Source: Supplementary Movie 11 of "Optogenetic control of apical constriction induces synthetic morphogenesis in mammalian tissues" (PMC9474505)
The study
The authors built OptoShroom3, a two-part, light-controlled version of Shroom3, a regulator of apical constriction. Blue light is meant to make the two parts bind. They test it in epithelial cell sheets and in neural organoids.

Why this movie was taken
Earlier work had linked Shroom3 to microtubules, so the authors filmed microtubules during stimulation. The sample is a live optic vesicle organoid (day 6) made from mouse embryonic stem cells stably expressing OptoShroom3. Its wall is a neuroepithelium whose inner surface, facing the lumen, is apical. SiR-tubulin labels microtubules (apparently the grey/white signal); GFP-NShroom3-iLID, one half of the tool, appears to be the green signal. The white polygon marks the area stimulated with 488 nm light. Single-panel view, confocal microscope, 37 °C. Elapsed time is printed in minutes; the last frame reads 50 min. The frame interval is not stated. Scale bar 20 µm. The movie opens with a title card.

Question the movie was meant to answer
What, if anything, happens to the microtubules and to the shape of the epithelium in and around the illuminated area over time?

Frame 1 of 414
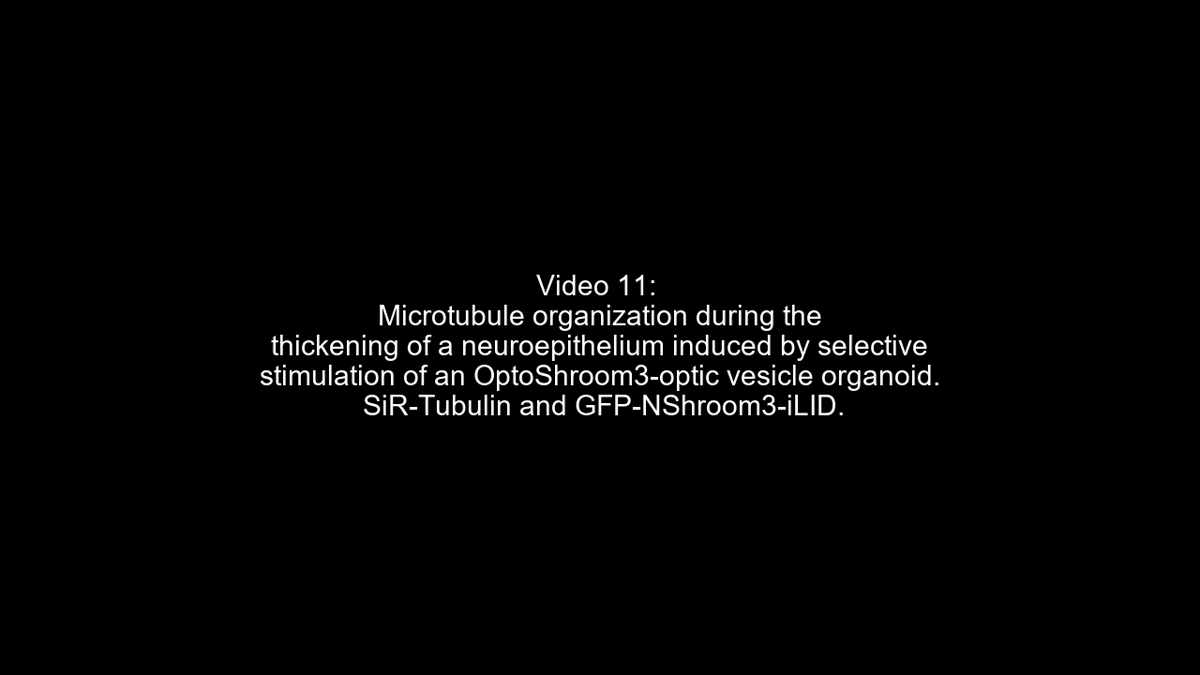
The optic vesicle organoid is a hollow ball of neural progenitors whose wall is a pseudostratified neuroepithelium: elongated cells with apical ends joined by actomyosin-lined junctions around the lumen and basal ends facing outward. In such epithelia, Shroom3 binds apical actin and recruits Rho kinase, which activates myosin II so that the apical surface contracts. A cell that keeps its volume while its apex shrinks must lengthen or widen basally, so constriction can bend or thicken the wall. OptoShroom3 splits this job: the GFP-NShroom3-iLID half should carry the actin-binding part to the apical junctions, and blue light should bring in the partner half, presumably carrying the Rho kinase-binding part.

Microtubules in neuroepithelial cells commonly run along the apicobasal axis, and other work links Shroom3 to their arrangement during cell elongation. SiR-tubulin, which binds polymerised tubulin, will test whether they reorganise when constriction is triggered locally or simply follow the changing cell shape.

No tissue is visible yet; this frame holds only the title card, so the resting state of the wall and its microtubules is still unknown. The card announces thickening, which is the authors' conclusion and remains to be checked against the coming frames.

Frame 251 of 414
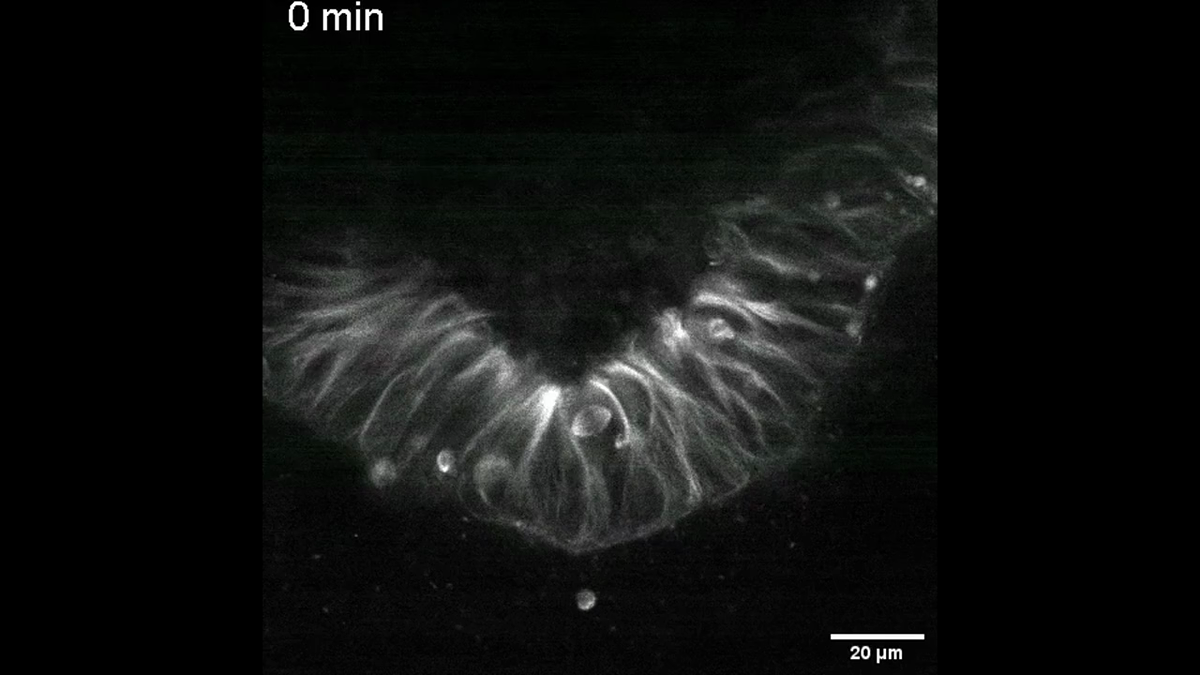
At rest, before any visible response, the neuroepithelium already has strongly polarised microtubules. SiR-tubulin shows bundles running along each cell from the lumen toward the basal surface, densest at the apical ends and splaying around dark ovals that are probably nuclei. This fits the usual epithelial arrangement, in which microtubules are anchored apically and support cell height and transport, though the label cannot show their polarity.

The wall is also already bent: cells at the fold have narrow apices and broad bases, and the tissue there is roughly 36 µm thick. Wedge shape and curvature therefore cannot be credited to the light; only further change can. A lens-shaped, tubulin-rich body about 8 µm long, in a rounded space just under the lumen, is probably a mitotic spindle, as progenitors in such epithelia divide apically.

The clock reads 0 min and no stimulation polygon is drawn. GFP-NShroom3-iLID gives no signal anywhere in the tissue, probably because the 488 nm light that excites GFP also triggers the tool and is withheld, so its resting location is unknown.

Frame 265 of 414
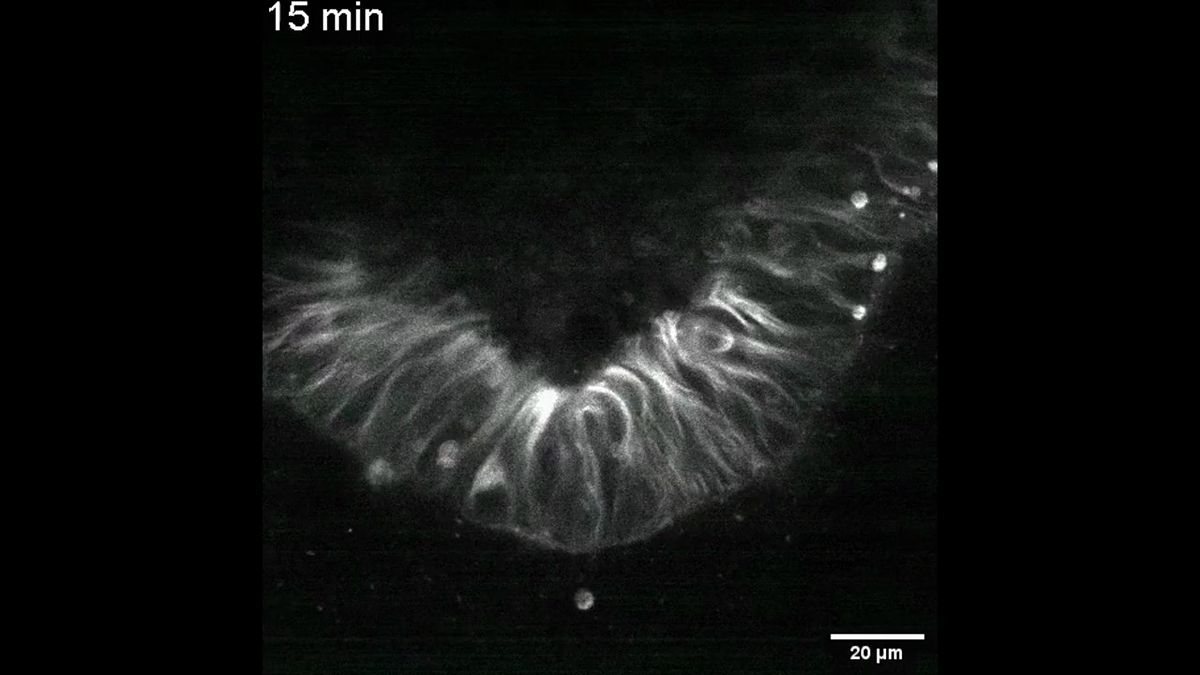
Over these 15 minutes the neuroepithelium holds its shape while individual cells remodel their microtubules, so this stretch reads as a baseline. No stimulation polygon has appeared, the wall at the fold is still about 35 µm thick, and most bundles keep their apicobasal course. The basal outline at the fold looks slightly blunter, too small a change to call a response.

The turnover is probably the progenitor cycle. The spindle-like body under the lumen persists at 5 min and is gone by 10 min, so that cell either finished mitosis or left the optical plane; no separating daughters are seen. On the neighbouring flank, a small tubulin-rich spot gives way to a large oval with a tubulin rim near the apical surface, perhaps a cell rounding for division. Near the basal surface, tubulin beside the fold gathers into a cap on the apical side of a dark, probably nuclear, oval.

Local microtubule rearrangement therefore occurs without tissue thickening, so a light response must exceed this background.

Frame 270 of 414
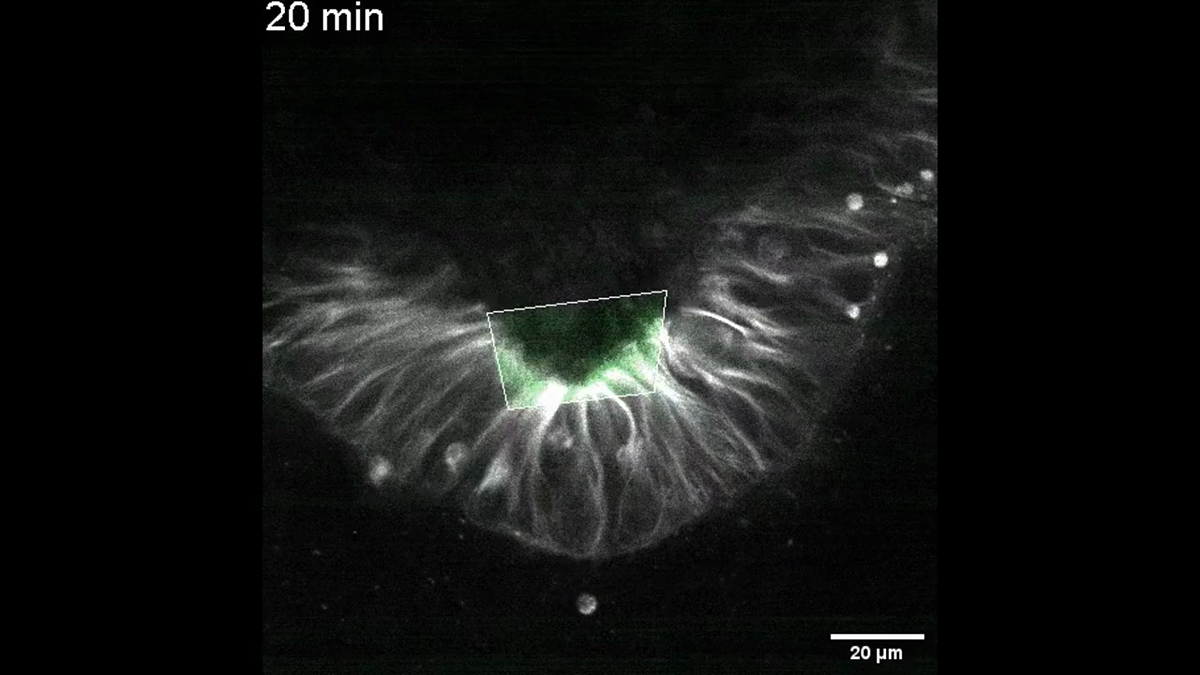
The epithelium shows its first tissue-wide change as blue light reaches the apical ends of the fold cells: apical tissue on both sides is drawn toward the fold. Microtubule bundles near the lumen on the unlit flanks shift about 2–3 µm foldward relative to the surrounding matrix, while the basal side of the flank that moves most stays put. The lumen, whose width was steady through 15 min, narrows by roughly 6 µm. Apical contraction pulling neighbours through their junctions would look like this, but it is a single five-minute step; the light's start within it is not shown, and a plane shift as stimulation was set up remains possible. The wall gains only about 2 µm, half of it a basal shift shared by the surroundings.

GFP-NShroom3-iLID appears inside the polygon. Its sharp limit reflects where 488 nm light excites GFP, so it does not show recruitment, and the partner half is not visible.

Bundles that arched beneath the lumen now run more directly toward the basal surface, although one remains hooked. Tension or cell elongation could draw them into line; turnover or focus could too. Outside the polygon, the rimmed oval on the flank is no longer distinct and a sharp bundle lies nearby; no daughters confirm division.

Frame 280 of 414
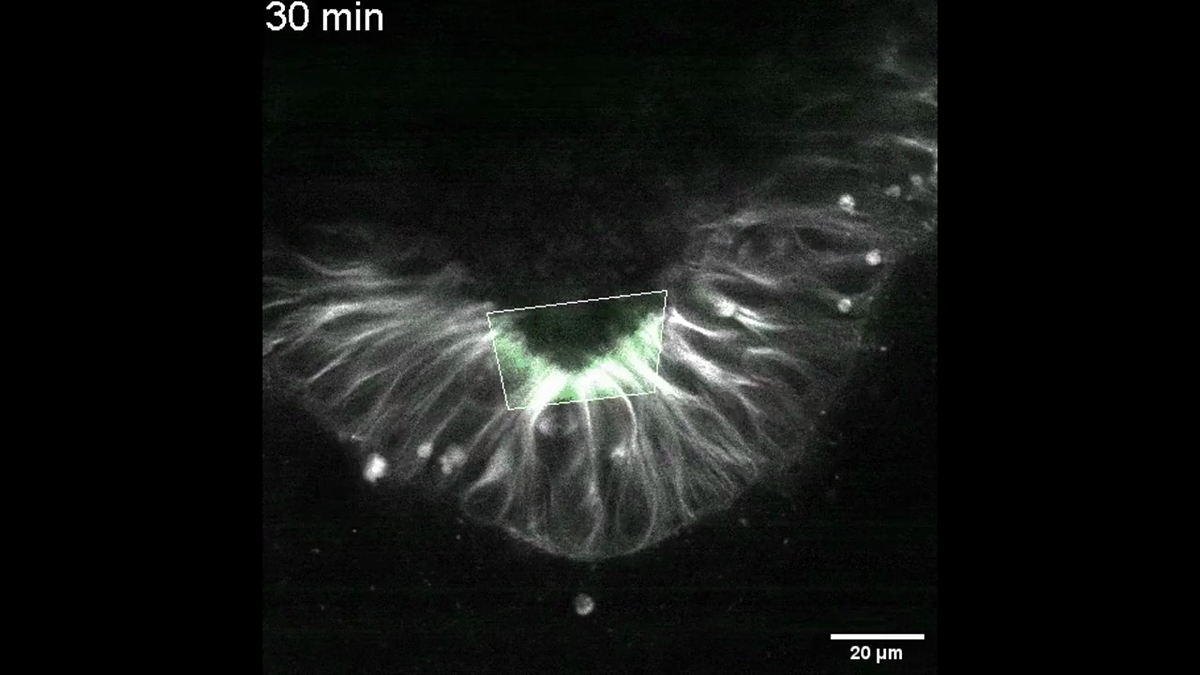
The neuroepithelium is now thickening where OptoShroom3 is stimulated, mainly because its cells extend apically into the lumen. From 20 to 30 min the apical surface at the fold advances roughly 3 µm while the basal outline barely moves, taking the wall from about 37 to about 40 µm. The nearly fixed basal side argues against simple sample drift, although a changed section plane could contribute.

Shroom3-driven actomyosin contraction could narrow the apices and lengthen the cells. The adjacent flank, outside the polygon, also shifts about 2 µm toward the fold, as expected if apical tension is transmitted through junctions. Apical widths cannot be resolved, so constriction itself remains inferred.

The microtubules stay continuous and apicobasal, and their dense apical ends follow the advancing surface. They are neither dismantled nor uniformly straightened: the hooked bundle stays curved, weakening my earlier hint of general straightening. They probably lengthen or slide as the cells elongate; whether they help drive this is unclear.

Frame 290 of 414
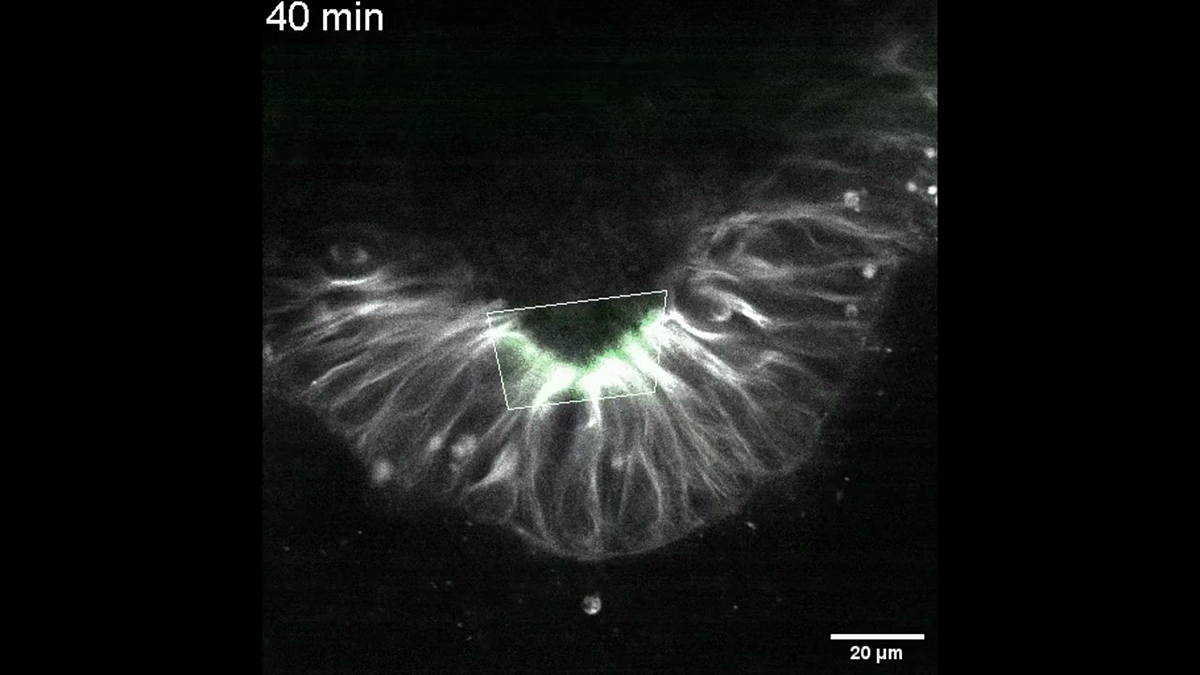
The stimulated neuroepithelium keeps the height it has gained but now lengthens more slowly. The apical surface at the fold advances only about 1 µm further over these ten minutes and the basal outline barely moves, leaving the wall at about 41 µm. The contraction is probably nearing balance with tissue tension and cell stiffness. GFP-NShroom3-iLID now forms a sharper rim along the lumen, which supports its apical location, although a focus change could also sharpen it.

The microtubules still span the cells apicobasally, converging on the constricted-looking apices. The hooked bundle fades by 35 min, leaving thinner, straighter bundles by 40 min; turnover, sliding or movement out of the plane could each explain this.

Cell cycling probably continues. Paired tubulin spots just beneath the polygon, perhaps spindle poles, are gone by 40 min, while a spindle-like body appears near the lumen on one unstimulated flank. On the other, bundles bow around a rounded cell. Such local bending therefore needs no direct illumination.

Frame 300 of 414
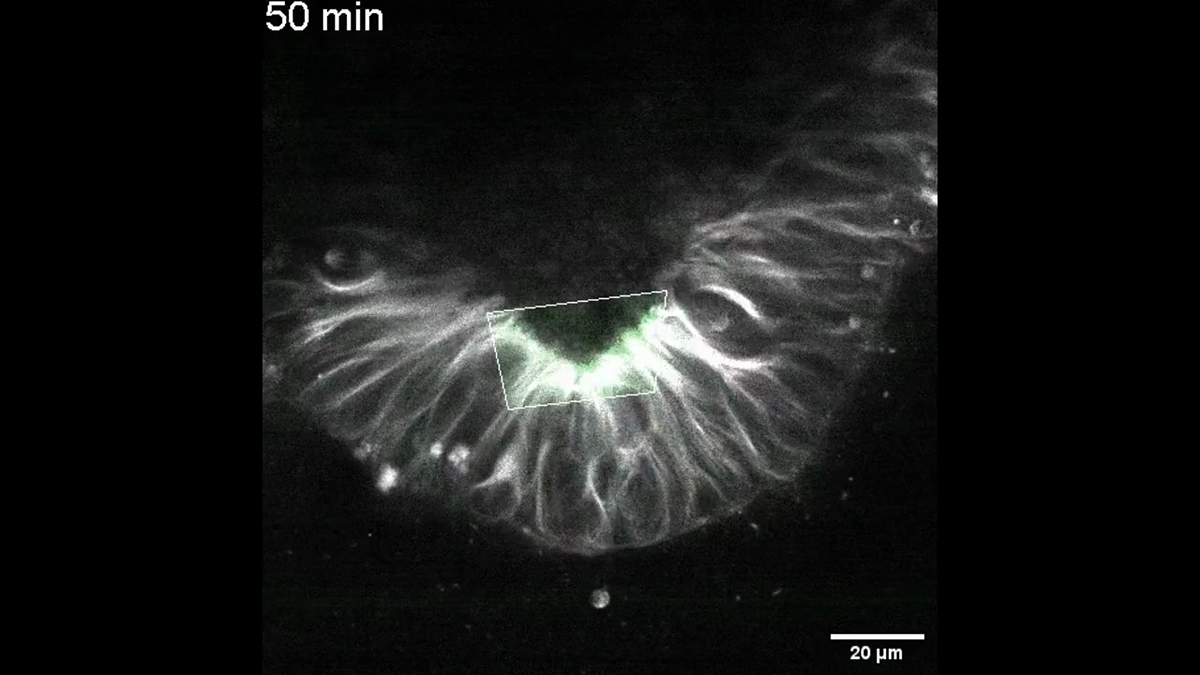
The stimulated neuroepithelium has stopped thickening: the apical surface holds its advanced position while the basal outline moves about 1.3 µm toward the lumen, leaving the wall near 41 µm. Contraction may now be balanced by tissue resistance. A particle just outside the fold moves inward with the basal surface, but matrix specks beside the organoid do not, so stage drift is an unlikely cause; the fold probably pulls its base and the adjoining matrix inward, although a tilted section could contribute.

The cells at the fold keep continuous apicobasal microtubules that fan from dense apical ends. Farther basally, bundles bend around rounded, probably nuclear, ovals, and one gathers into a branched cap over such an oval. The array therefore adapts to cell shape and nuclear position without obvious disassembly, though this cannot exclude a direct Shroom3 effect.

Beside the polygon, bundles bow farther apart around a widening clear cell containing a faint tubulin body, probably a cell rounding for mitosis. A similar cell persists on the opposite flank. Its neighbours probably bend their microtubules to accommodate it, so this striking local rearrangement need not be a light response.

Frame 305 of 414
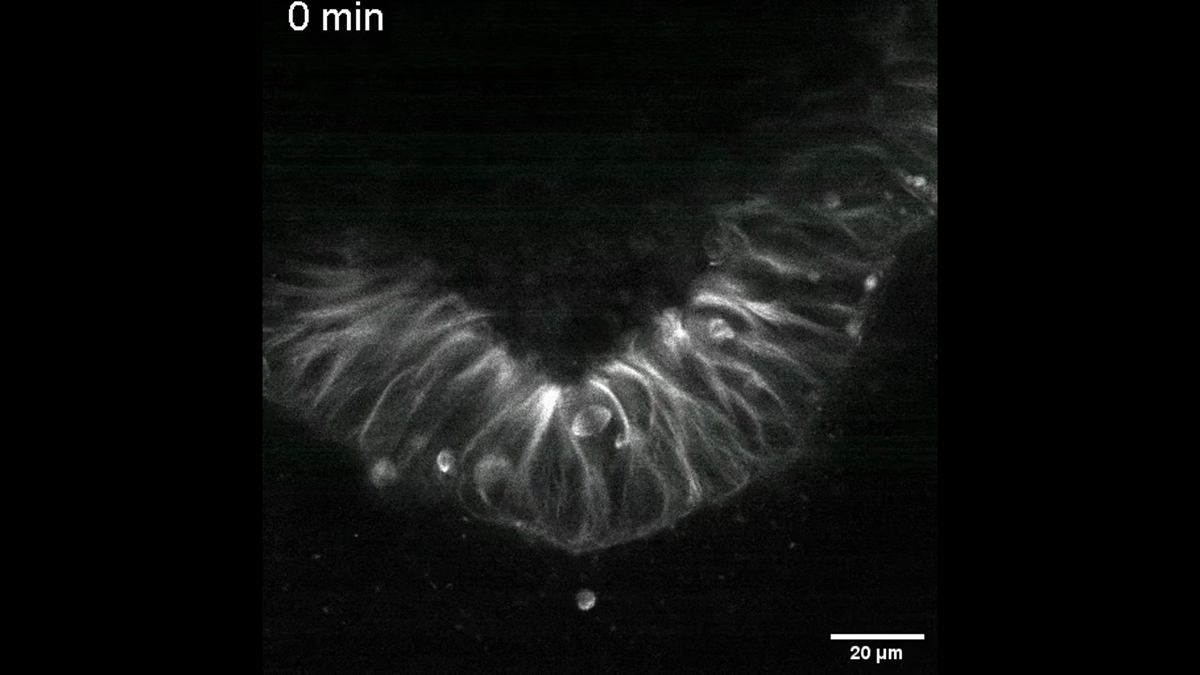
The neuroepithelium has not relaxed: the clock returns to 0 min and the same resting wall and spindle-like body reappear, so the movie is replaying. The absence of GFP-NShroom3-iLID signal therefore says nothing about OptoShroom3 dissociating or the tissue recovering.

The jump does set the end state beside the start. At the fold the cells went from about 36 to about 41 µm tall, almost entirely by apical advance into the lumen. The basal tip looks somewhat blunter at 50 min, but resting differences of that size already occur between time points, so this is weak evidence of basal shape change. The flanks' apical surfaces also lie closer together at 50 min, which fits apical tension pulling in neighbouring cells, though a changed section plane could contribute.

The microtubules remained apicobasal throughout, with a denser, more continuous apical band at 50 min. Crowding of microtubules in narrowed apices could produce that, but much of the band is saturated and lies under the light, and SiR-tubulin uptake may add brightness. They probably accommodate elongation; this single organoid cannot show whether they drive it.

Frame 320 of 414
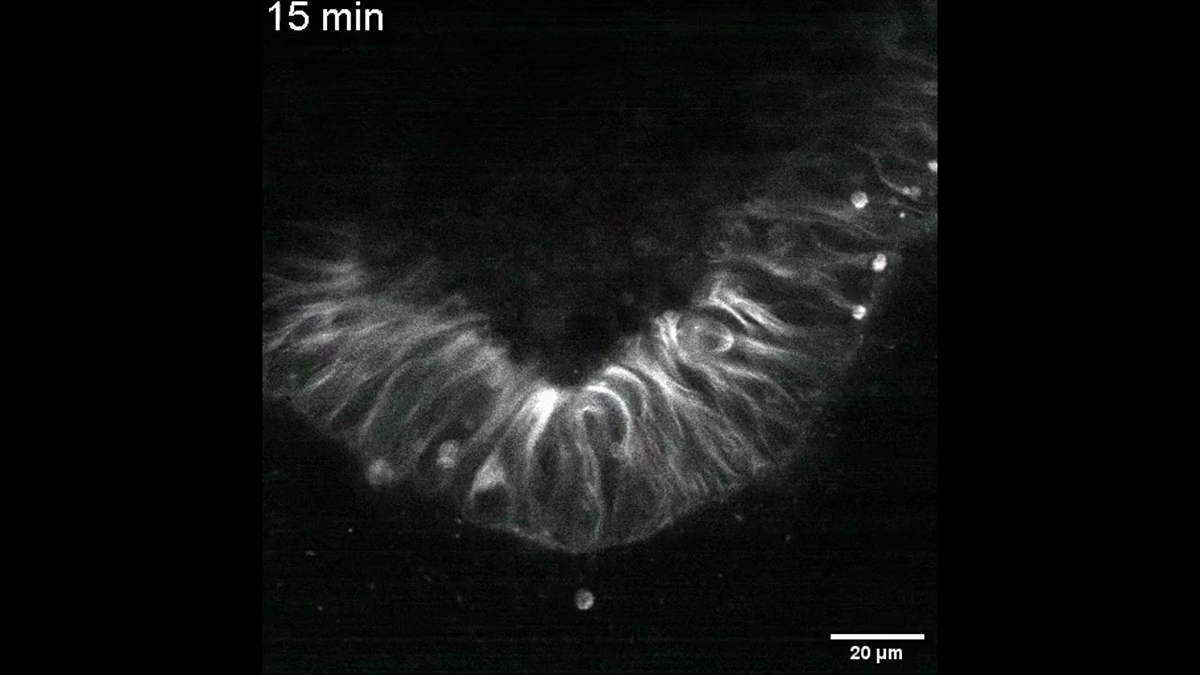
This replay shows the neuroepithelium's unstimulated 15 minutes again: individual cells rearrange their microtubules while the tissue holds its form. The wall at the fold stays near 36 µm with both surfaces in place, so the later apical advance exceeds this background.

The spindle-like body turns slightly and brightens on one side between 0 and 5 min, then is gone at 10 min, leaving curved bundles. Images come only every 5 minutes, so anaphase could fall between two of them, as could a slip out of plane.

On the flank, a compact tubulin spot becomes a smooth oval rimmed by microtubules by 10–15 min, with neighbouring bundles bowed around it. I earlier suggested mitotic rounding, but a rim around a dim centre fits a microtubule cage around an interphase nucleus near the apical surface at least as well. Nuclei in such epithelia commonly migrate apically before division, though a small focus shift could also reveal this one.

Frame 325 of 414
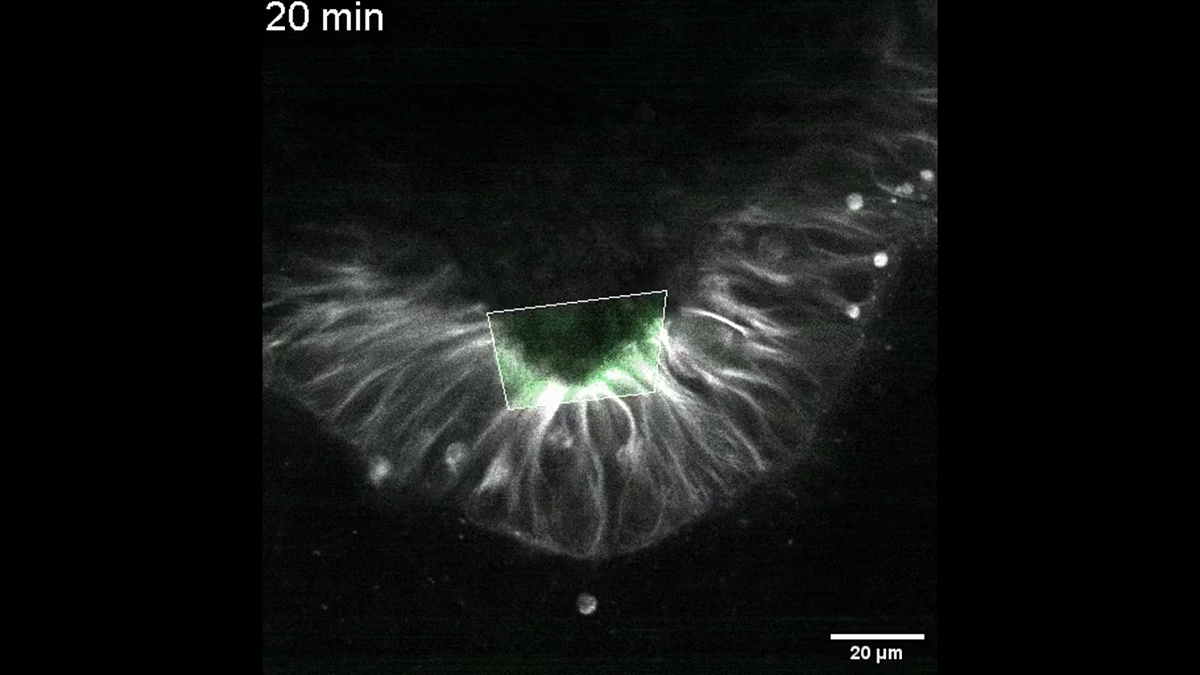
The cells at the fold have had at most five minutes of blue light, yet the apical tissue around them has already moved. iLID pairs commonly bind within seconds, so OptoShroom3 could already be recruiting Rho kinase. The wall gains about 2 µm: the apical surface rises nearly 1 µm while the basal outline moves outward about 1 µm, and the basal part is shared by the particle outside and thus mostly drift. The flanks' apical ends converge more than drift allows and narrow the lumen, as expected if contraction begins at once; because unlit flank tissue is included, this would have to be transmitted tension or a shifted plane.

Tubulin signal in the lit apical tissue also jumps, sharply enough at the polygon's edge that it is probably an imaging effect of the added light rather than new microtubules.

Beneath the lumen, one small microtubule hook gives way to a bundle running straight to the apex, while its larger neighbour stays arched. Changes also occur beyond the polygon: paired tubulin spots appear just basal to it, the basal cap narrows, and the flank's rimmed oval is replaced by a sharp bundle beside a dim area. Such scattered changes suggest a focus shift plus ordinary turnover.

